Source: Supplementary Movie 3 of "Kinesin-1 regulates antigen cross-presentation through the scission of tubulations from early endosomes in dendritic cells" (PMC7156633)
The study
The authors use mice lacking Kif5b, the kinesin-1 heavy chain, in blood cell lineages, and drugs acting on the cytoskeleton, to study how dendritic cells traffic and process internalised antigen.

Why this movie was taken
It is the vehicle control for a drug experiment in which cells are pre-treated with nocodazole (depolymerises microtubules) or latrunculin B (depolymerises actin filaments). Here wild-type bone marrow-derived dendritic cells received DMSO only. Green is Alexa Fluor 488 wheat germ agglutinin (WGA), taken up by endocytosis (in this assay, a 5 min pulse and 5 min chase); the paper uses it at this stage to mark early endosomes (EEA1-positive). Single panel, live spinning disk microscopy, 63x objective, 50 ms exposure, close-up view. The printed clock runs from 00:00 to 05:06 min. No scale bar is visible in the frames supplied; the frame interval is not stated.

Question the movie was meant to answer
How do WGA-labelled endosomes move and change shape over about 5 min in control cells, for comparison with drug-treated cells?

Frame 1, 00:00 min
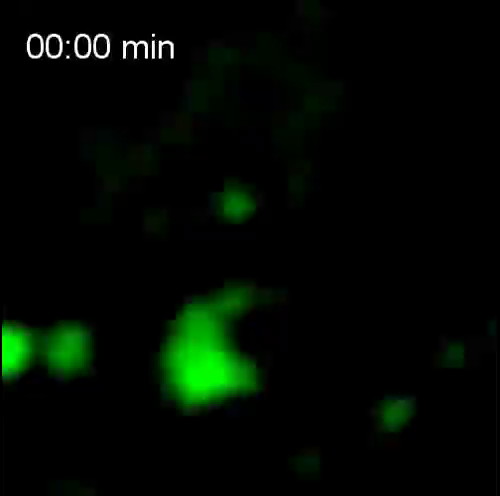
This dendritic cell has taken up wheat germ agglutinin, a lectin that binds sialic acid and N-acetylglucosamine on surface glycoproteins and is carried inside with them. At this stage the label marks mainly EEA1-positive early endosomes, where cargo is sorted for recycling or for degradation and antigen processing. In other cells, dynein and kinesins pull early endosomes in opposite directions along microtubules. Motor pulling also draws out membrane tubules, while branched actin supports sorting domains and helps fission. Because this cell received only DMSO, both tracks should be intact, so its endosomes give the baseline for movement, tubulation, fusion and fission.

The endosomes are already very unequal in size and load. One large compartment holds much of the lectin in a thick, curved body, and a thinner, dimmer arm tapers from one end, probably membrane being drawn into a tubule. A single frame cannot exclude several small endosomes packed below resolution, or labelled membrane curving around an unlabelled vacuole. Two rounded endosomes lie close together to one side, with faint signal between them that could be a membrane bridge or just blur. Smaller, dimmer puncta nearby are probably vesicles carrying less lectin. Direction of travel, and whether the arm is extending or retracting, cannot yet be judged.

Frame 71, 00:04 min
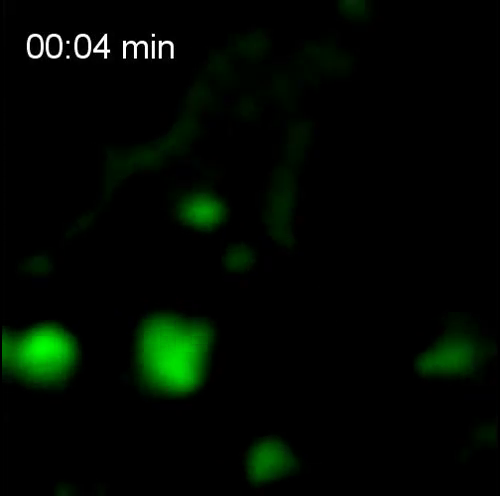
The large endosome sheds a small carrier within about three seconds. Its arm swings upright, swells at the tip and narrows to a faint neck, and then the tip stands alone as a dim punctum that is still separate now. This supports reading the arm as a tubule and fits fission, probably from motor pulling plus actin- and dynamin-assisted scission; a neck too thin to detect remains possible. The parent body loses its notch and becomes compact, as if membrane tension had relaxed, which weakens the idea of a vacuole in the notch.

Below, another small endosome stretches along a line toward a dim punctum, and half a second later a rounder, brighter endosome sits close to that punctum's place. A burst followed by a pause is typical of microtubule motors. The brightening is unlikely to come from fusion of these two, because the lectin signal now is about three times what both carried at the start; refocusing, or another endosome entering the focal plane, explains it better. The neighbouring pair keeps its faint link while the inner member brightens, so content exchange is possible but unproven. Dim linear structures nearby may be lectin-bearing tubules or surface folds.

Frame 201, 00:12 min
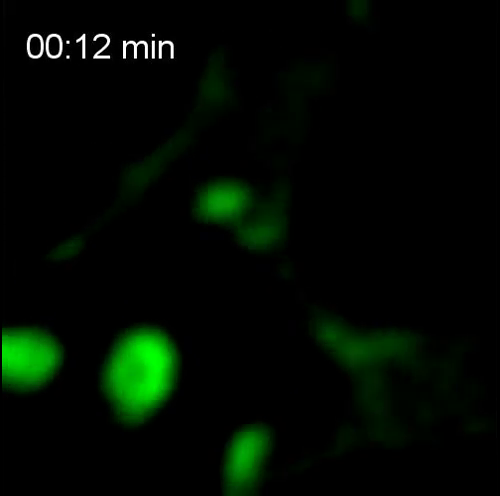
The endosomes are being pulled, reshaped and probably joined together within seconds, as expected where both cytoskeletal tracks are intact. The large endosome shifts from angular to oval, draws out a short tip at about 00:09, then loses it within two seconds and rounds up without visibly releasing a carrier. Motors probably pulled the membrane briefly, and tension drew it back. Its centre is now dimmer than its rim, fitting lectin bound to glycoproteins of a limiting membrane around a lumen. This revives the vacuole idea I had downplayed, although a curled tubule could look similar.

The linked pair loses its waist between 00:08 and 00:09 and becomes a single smooth body, which favours fusion, though overlap remains possible because the field cuts it off. The lower endosome that had paused stretches and dims from 00:05, becomes two puncta by 00:08 and one rod again by 00:10: division followed by refusion, or a neck too thin to see. The upper endosome, at the edge of the shed carrier's position when that carrier disappears at 00:05, moves out to the faint line and back, suggesting opposing motors or motor switching; it may have taken the carrier up.

To the other side, a compact endosome dims as a broad, faint sheet appears around it. The sheet's edge runs on into the faint line as one smooth curve, so lectin left on the cell surface fits better than tubules, though focus prevents certainty.

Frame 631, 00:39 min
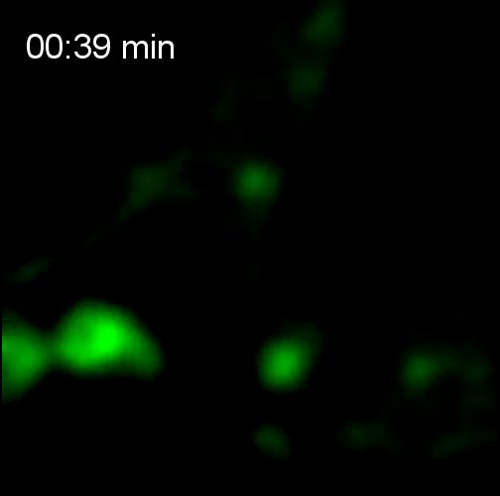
The endosomes now alternate between joining and dividing, and their membranes are pulled outward. At 00:15 a small endosome comes up to the large one, touches it and vanishes within a second, leaving only a faint nub at the contact. This looks like fusion, although the small body could have slipped out of focus. The large endosome rounds up with a clear dim centre at 00:21, strengthening the reading of a lectin-lined vacuole, although a curled tubule is still possible. It meets its neighbour at 00:22; the contact broadens until 00:26 while the opposite side tapers to a point, then narrows to a waist that persists to 00:39. Docking or transient fusion fits better than complete merging, and blur could supply the faint bridge. The lasting taper suggests sustained motor pulling on one pole.

The rod below bends and turns, becomes two lobes by 00:26 and then two puncta, briefly apart and joined again by a thin neck until 00:31. They then separate, probably by fission, although the rod may have been two docked endosomes all along. The upper product goes straight to the large endosome, touches its tapering side at 00:33 and leaves within a second, a contact without merging. A small endosome also moves onto and off the faint line. The dim sheet rearranges and fades at its edge, as a surface fold would.

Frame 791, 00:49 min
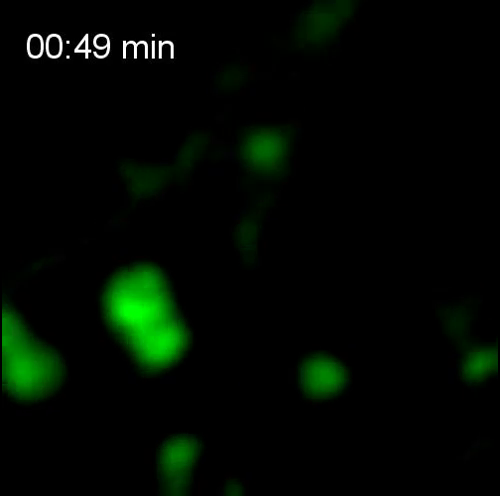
The large endosome lets go of its neighbour and then reorganises itself, so their contact was brief docking or a transient membrane bridge. By 00:41 a dark gap replaces the waist, and the neighbour withdraws, then returns stretched but separate. The taper is not the sustained pull I proposed: it shortens by 00:43 and extends again at 00:44. At 00:45 its tip reaches toward the small round endosome on that side, which draws out a matching point, so that only a faint thread or gap separates them. Within a second both points are gone, and the taper has swelled into a blunt lobe as the whole body turns upright. A brief tether that broke, or two motors pulling along the same track, could do this. The lobes stay joined, and their bright junction could be two docked endosomes with overlapping membranes or one compartment constricting before fission.

The upper endosome trails a dim tail at 00:46, which by 00:49 lies as an elongated structure almost clear of it as the endosome moves away, suggesting a tubular carrier being released, although an independent vesicle passing nearby could look the same. Elsewhere, an elongated endosome enters, and another moves outward while its mesh fades, perhaps by leaving focus.

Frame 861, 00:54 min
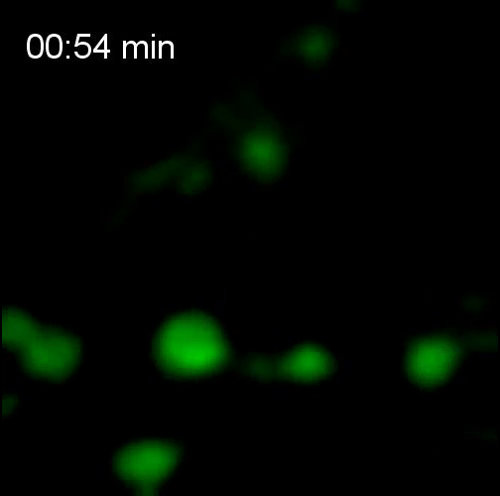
The large endosome now divides, settling the earlier doubt toward two separable bodies: its lobes stay joined at 00:50 but stand apart by 00:52. Whether this was true fission or the undocking of two endosomes remains open. The larger product rounds up immediately, as if a pull on its membrane had been released, with a patchy, partly dimmer interior that still fits a lectin-lined vacuole. The smaller one is angular and nearly still until 00:53, then speeds away, stretched, with a dim trail toward its partner, whose facing side is drawn to a point. A thin tether that had been too faint to see could explain this, as could a newly pulled tubule. Motors probably drive the burst.

The previously steady round endosome also leaves, running outward after 00:52 and gaining a short extension. The lower endosome grows a side tubule by 00:53 and loses it within a second, without a visible carrier. The elongated structure I called a possible released carrier becomes compact and returns beside the upper endosome at 00:50, which weakens one-way release.

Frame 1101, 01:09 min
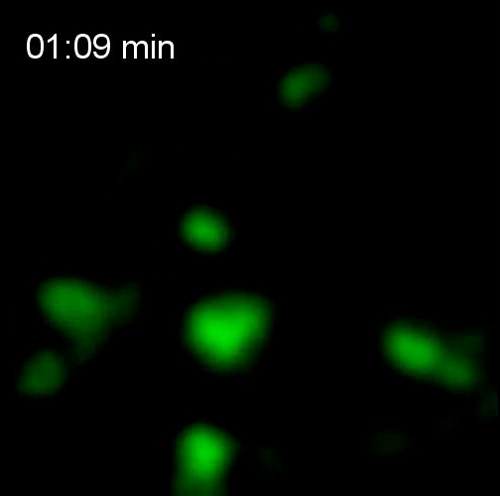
The body that had just parted from the large endosome visits another endosome and then comes back. It stretches into a bent, dim tubule at 00:56 and by 00:57 reaches the round flank endosome at one end while faint signal runs back to the large one at the other, a bridge lasting about a second. It lets go of the round endosome, reverses by 00:58 and is pressed against the large one by 01:01 to 01:04. It shifts around that partner's surface, and by 01:09 a compact endosome stands clear of it. The lectin signal it carries is about the same before and after the contact, so repeated docking, or "kiss-and-run" fusion with little net transfer, fits better than full mixing; in worm intestine, kiss-and-run contacts do let cargo pass between endosomes (PMC9359993). The return strengthens the tether idea, although opposing motors could reverse it without one. The large endosome's centre is now bright, so these frames no longer support a dim lumen, though focus matters.

The endosome on one flank keeps a blunt arm from 00:58 and adds a second point by 01:09, suggesting steadier motor pulling than the earlier brief tips. On the opposite flank, an arriving endosome joins the round one as a two-lobed body, docked or fusing. The upper endosome moves outward as its mesh fades.

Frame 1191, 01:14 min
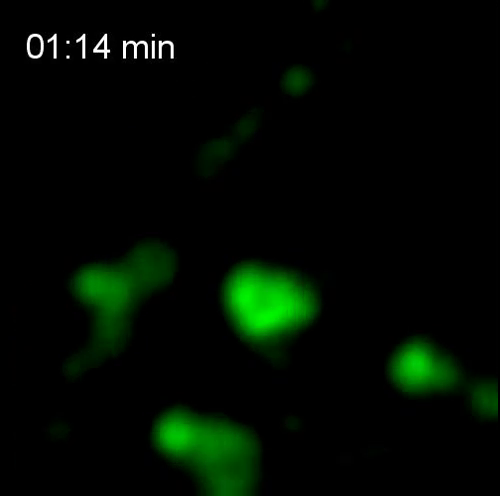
The body freed from the large endosome now moves off, so their last contact ended in real separation. It moves outward in about five seconds, alternating between compact and stretched, and by 01:14 is a thin, dim, beaded string pointing toward the upper endosome. Motors pulling its leading end along a microtubule would do this. Its total signal falls to about a quarter by 01:13 while the endosomes nearby keep theirs, so it is probably also sinking out of focus. The large endosome shows a dim centre within a bright curved rim again by 01:13, so I dismissed the lumen too early; a curled tubule still fits. A faint point also persists on its lower side.

The flank endosome becomes three-armed: one arm swells at its end, while another reaches the small endosome below, which then fades to a faint tip, either fusing or leaving focus. On the opposite flank, the docked pair comes apart. The lower endosome now shows a bright end beside a broad, dimmer body, perhaps two docked compartments whose contents have not mixed.

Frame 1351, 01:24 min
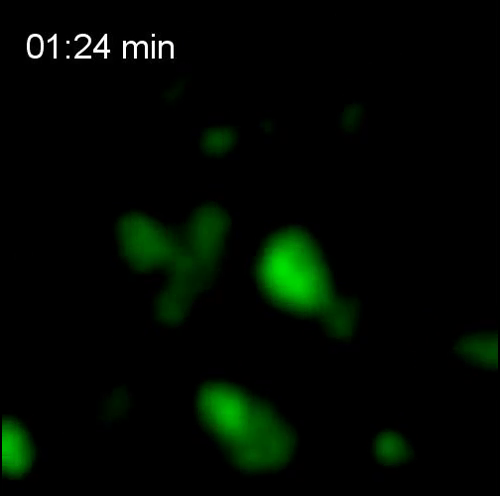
The large endosome is now keeping a membrane outgrowth long enough to shape it: the faint point on its lower side persists, broadens by 01:18 and becomes a dim lobe on a narrow neck by 01:24. Sustained motor pulling could draw out such a bud, and the neck would be a site for scission, but none is visible yet; a dim vesicle docked there would look alike.

The beaded string divides: at 01:15 its leading half reaches and joins the upper endosome in one dim line, while its trailing half stands apart and by 01:17 is a compact punctum that lingers nearby. Scission of a stretched carrier, with one part handed to another endosome, fits this, though both parts are dim enough for focus to mislead.

The three-armed endosome loses its thin lower tip by 01:18, then dims and opens into a branched form, with one lobe joined to a rod by a faint bridge. Tubulation or partial division fits, though defocus could contribute to the dimming. The lower endosome's unequal halves remain joined without evening out, favouring docking or segregated membrane domains over full mixing. These three bodies shift together, but the lingering punctum moves the opposite way, so any shared movement is local flow or cell movement rather than drift of the whole field.

The round flank endosome stretches at 01:21, trailing a tail, and runs outward.

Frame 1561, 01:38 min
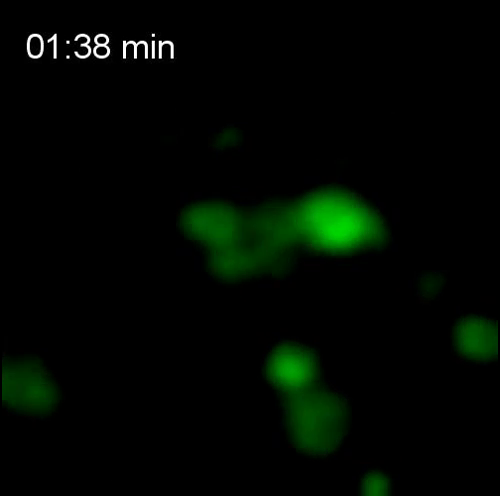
The large endosome releases its bud and then joins the branched one. The lobe's neck lengthens and thins to a thread by 01:26, and by 01:27 the bud is a separate dim punctum while the body has rounded up. It stays separate and moves outward. Because the thinning neck can be followed to the break, scission is the best reading, although a link too faint to see cannot be excluded. A bright curved rim around a dimmer patch returns briefly at 01:29, again fitting a lumen.

The branched endosome opens into a dim loop by 01:31, perhaps interconnected tubules or membrane around an unlabelled space. The large endosome first touches it through a faint link at 01:28, meets it broadly by 01:33, throws out a thin spike on its free side at 01:34 and stretches along it at 01:35. A dim bridge remains at 01:38, but the brightness stays unequal, so docking or a narrow connection fits better than full merging.

The lower endosome pinches into a bright round head and a dimmer body, now joined at a narrow neck: either fission beginning or two docked compartments. An endosome entering at the flank sends a thin tubule inward at 01:29, then withdraws outward by 01:31, consistent with opposing motors.

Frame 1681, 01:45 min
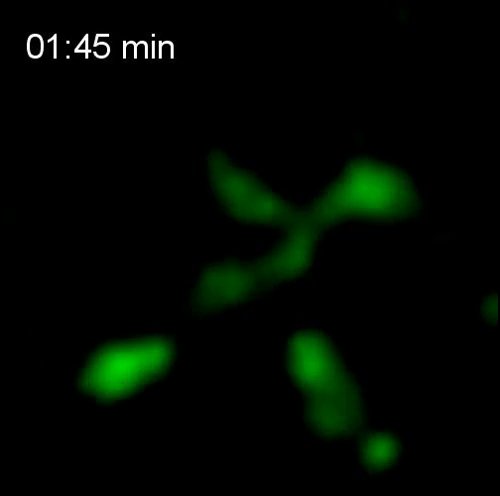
The large endosome and the branched one now form a four-armed tubular network, which suggests membrane being pulled from several points at once. The dim loop opens into a V by 01:39. At 01:41 the V's lower tip swells into a knob, and half a second later the knob is a separate small endosome, so the branch itself probably budded it. The small endosome trails a tail toward the flank endosome, and at 01:43 to 01:44 it is joined to both at once: to the branch by a thickening tubule and to the flank endosome by a thin link. By 01:45 the flank link is gone and the small endosome has become one arm of the network. This looks like release and recapture along one track, with a thin tether or opposing motors as the likely means.

By 01:45 the large endosome tapers into the shared junction, while the branched endosome's outer lobe stretches into a spindle pointing away. Motors on different microtubules could do this. The arms brighten slightly as the large body dims, which would fit lectin flowing through a continuous lumen or membrane, but refocusing or crossing tubules remain possible.

The lower endosome's neck disappears by 01:39, so the pinching I noted did not lead to fission; its unequal halves persist as a small round endosome approaches its dimmer end.

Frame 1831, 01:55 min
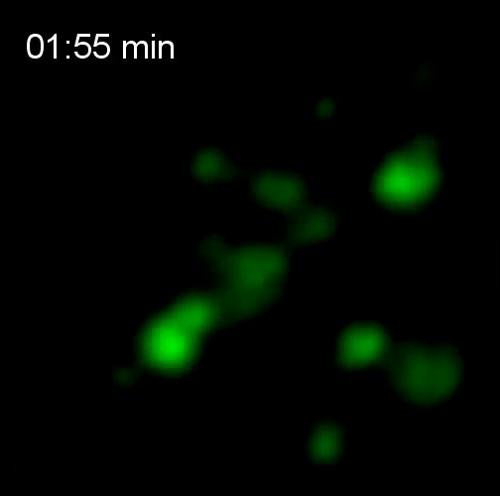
The shared network comes apart, and part of its membrane passes to the flank endosome. The large endosome pulls free by 01:47, then becomes compact and bright again. This weakens my idea of lectin flowing out of it, since brief docking plus stretching or refocusing would explain the earlier dimming.

The remainder forms a C-shaped tubule whose lower end reaches the flank endosome through a thin link. That end broadens by 01:48, and by 01:49 the tubule has split into an upper rod and a broad dim lobe held by the flank endosome. Opposing motor pulls could break it, perhaps with actin- and dynamin-assisted scission. The lobe remains dimmer than its partner, favouring docking or a narrow connection over full mixing. At 01:50 the large endosome pushes out a knob toward the rod and by 01:51 the two nearly or just touch; at 01:52 the rod's end lies against both the large endosome and the lobe. The large endosome then withdraws, while the rod keeps the lobe and beads into three bodies by 01:55, probably early fission or tension-driven pearling, with faint bridges remaining.

The lower endosome is touched by the small round one until 01:48 and parts from it without fusing, swings around, and again narrows to a neck; its earlier neck reversed, so fission is not assured.

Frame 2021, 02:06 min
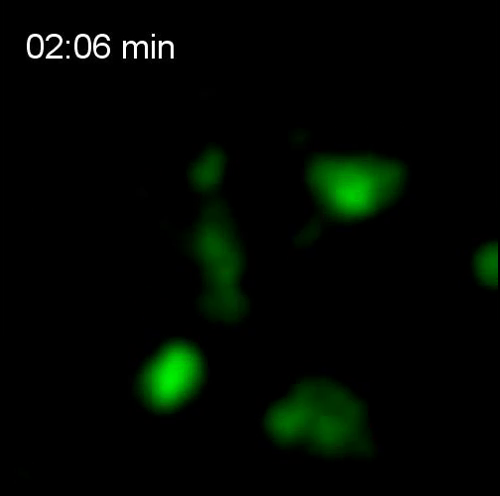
The flank endosome gives up the dim lobe it was holding, which supports docking over merging. The lobe is pressed broadly against its side until 02:00, when the boundary between them is hard to see; then only a narrow contact remains, and by 02:06 the two are clearly apart, still unequal in brightness. The beaded rod divides in part: its outer bead separates by 01:55, while the other two stay linked, press against the lobe at 02:00 and are no longer distinct by 02:01, probably absorbed into it. The combined body then draws out into a long tubule and by 02:03 reaches the same outer bead again, holding it until it nearly parts at 02:06. So a piece that had apparently been released was recaptured by its parent membrane, through a tether too thin to see or by opposing motor pulls.

The lower endosome almost splits at 01:57, then rejoins. Its dimmer half briefly approaches the head in brightness at 02:06, so mixing looks more plausible than I allowed, although a change of focus could do this. The large endosome grows a blunt arm, then several points, suggesting pulling at multiple sites; a thin tubule extends from its lower side at 02:06, barely joined to it.

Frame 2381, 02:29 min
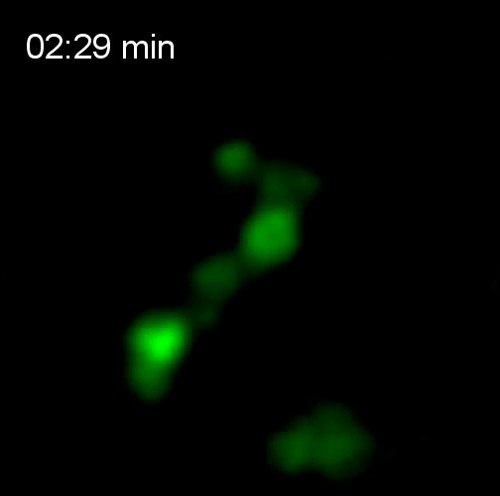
The endosomes link end to end into one chain, made by repeated tethering rather than merging. The dim tubule first reaches the large endosome at 02:09, giving a short-lived row of four bodies, and lets go by 02:10 as two separate puncta. These are a single dumbbell again by 02:14, so the division either reversed by refusion or left a neck too thin to see. The dumbbell touches the large endosome by 02:22 and bridges it to the flank endosome by 02:26; by 02:29 it has narrowed to a bead and a faint link beside the flank endosome. It stays much dimmer than both partners, which favours docking or narrow necks over full content mixing.

The large endosome, meanwhile, grows a lobe that splits off between 02:11 and 02:12, leaving a round body with a small, tailed body above it and a dim punctum to one side: probable fission, since the two-lobed stage leads straight into it. A dim body there touches it again by 02:18, stretches against it by 02:22, parts by 02:26 and touches it again by 02:29, with the small upper endosome alongside. Opposing motors on intact microtubules could drive this traffic.

The lower endosome's head is brighter again from 02:10 to 02:22, so the mixing I considered now looks doubtful.

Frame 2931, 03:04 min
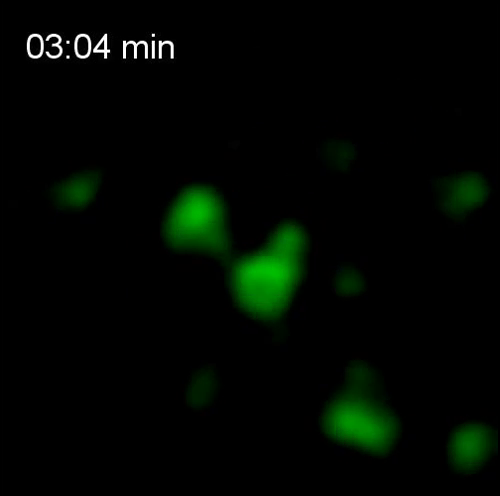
The chain breaks up, but its two main endosomes keep reaching for each other, so linkage here looks reversible. The dim intermediate between the large and flank endosomes widens by 02:35, thins by 02:41 and is almost gone by 02:47, probably absorbed or broken by opposing pulls. The endosomes draw close by 02:52 and part by 02:58; by 03:03 they are joined again, through a flank taper that is thin by 03:04. Microtubule motors pulling at individual poles could do this.

Both shed membrane as they part. The large endosome draws out a point at 02:55 that is a free punctum by 02:56; the flank endosome's dim tail thins to a thread and stands alone by 03:00. In each case the outgrowth can be followed to the break, so scission is likely. The punctum runs to the lower endosome, touches it at 02:58 to 02:59 and leaves. The pair becomes more alike in signal mainly because the flank endosome loses about a third of its own, part of it with its tail, so exchange through necks is not needed to explain it.

The large endosome gains a stout arm by 03:04, after a dim body beside it joins that pole. Below, the lower endosome's dim body touches a round endosome at 02:43 to 02:45 and by 02:55 bridges two bright ones, never brightening to match them, favouring docking over mixing.

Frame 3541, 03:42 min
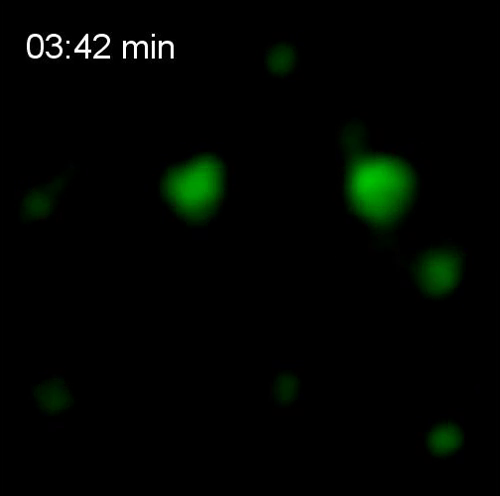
The large endosome breaks its link with the flank endosome at 03:05 and stays apart, so the mutual reaching I described does not continue. By 03:11 the flank endosome's taper is gone. The large endosome's stout arm has merged into a body drawn out toward a dim tail, and it travels that way until about 03:23, then rounds up by 03:30. Motors pulling on the tail would explain both the stretching and the movement, with membrane tension restoring the shape. A dim outgrowth persists on that pole to 03:42, probably a tubule or docked vesicle.

The opposite pole trades membrane with smaller bodies instead. A dim punctum hovers there from about 03:09 and is joined to the endosome by a thread several times, at 03:21, 03:28 and 03:29. Nearby, a smaller endosome splits at 03:25, and the inner part moves in beside that punctum and thread before leaving by 03:28. The smaller endosome stretches at 03:30 toward a punctum through a curved tubule and lets go at once. At 03:35 a tubule from the large endosome runs through a dim punctum to the smaller endosome; by 03:36 it has broken, leaving a blunt point, a free punctum and a compact endosome. Repeated tethering and scission fit this relay, which ends with the smaller endosome beside the large one, unjoined.

The lower endosome becomes two-lobed by 03:15, then dims and seems to break up toward the field edge, but defocus prevents me from calling it fission.

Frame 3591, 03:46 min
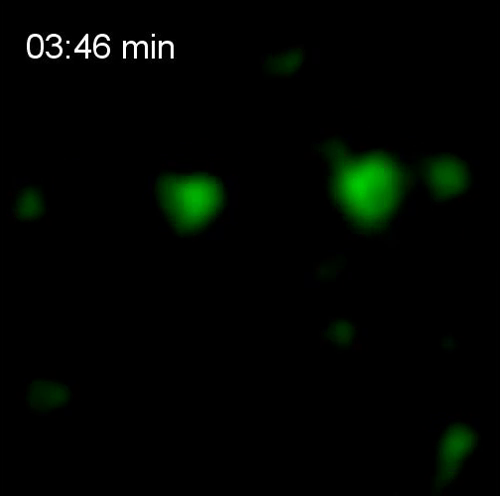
A smaller endosome now swings past the large one without fusing, which suggests a loose tether or transport along a microtubule passing close by. At 03:42 to 03:43 it points a faint taper at the large endosome. The taper then disappears, the small endosome creeps closer, and after 03:45 it moves quickly along the large one's flank, through about a sixth of a turn around its centre, keeping its compact form and lower brightness. Only faint signal lies between them, so a continuous membrane bridge is unproven.

The large endosome keeps the same dim outgrowth through this, favouring a stable tubule or docked vesicle over a brief pull. Its other pole draws out a fine tubule at 03:43 that shortens within a second, leaving dim signal beyond it. That could be a released carrier, but a faint spot was already there, so contact with an existing vesicle is equally possible.

Elsewhere, a small endosome retracts its beaded tail by 03:45, another travels toward the large endosome, and the lower one abruptly stretches at 03:46. These independent movements fit motors acting locally rather than whole-cell drift.

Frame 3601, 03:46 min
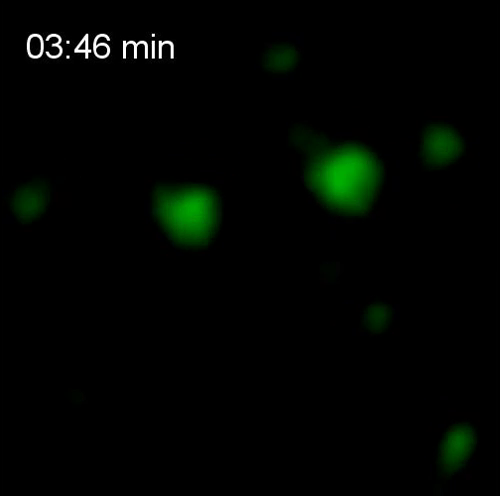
The large endosome is probably now being pulled from the pole that carries its dim outgrowth. Within less than a second on the clock, it moves in that direction, and the outgrowth, still attached and leading, becomes longer and fainter. This favours a tubule under motor tension over the passive, stable structure I described, although a docked vesicle moving with it would look similar. The opposite side stays blunt.

The small endosome that had circled it moves off on its own course. The gap widens and the faint signal between them disappears, which weakens the loose-tether idea and favours a close pass along a nearby microtubule. The other bright endosome moves a different way, again arguing against whole-cell drift.

The lower endosome loses most of its tail and becomes oval, so its stretch was brief: probably a motor letting go and membrane tension restoring shape. A dim punctum farther out nearly vanishes, most likely by leaving focus.

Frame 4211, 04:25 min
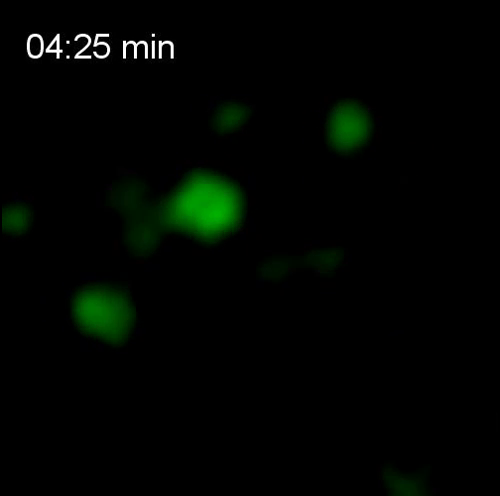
The large endosome is pulled by its leading outgrowth, and the outgrowth makes and breaks a link with the other bright endosome many times. The outgrowth thickens at its base by 03:52 and ends in a dim bulb. At 03:55 the bulb sends a thread to the other endosome, and at 03:56 to 03:57 it hangs from that one alone, with a dark gap to the large endosome, before rejoining the large one at 03:58. By 03:59 the other link is gone and the large endosome is a spindle behind a long tubule, having advanced well beyond its neighbours. This supports a microtubule motor pulling on that pole, and shows the bulb to be a separable body that can change holder.

The endosome then stalls and shortens. The bulb touches a small endosome ahead at 04:00 to 04:02, and a three-way junction of bulb, large and other endosome forms, parts at 04:08, reforms, thins at 04:12 and parts at 04:15, with only thread-like touches after that, at 04:16 and 04:20. The bulb stays dim throughout and is two-lobed by 04:25, so docking or narrow tethers fit better than full mixing. Neighbours creep the same way but by very different amounts, so rigid drift explains little of it. Nearby, a dim elongated endosome alternates between a rod and two faintly joined lobes; fission is not visible.

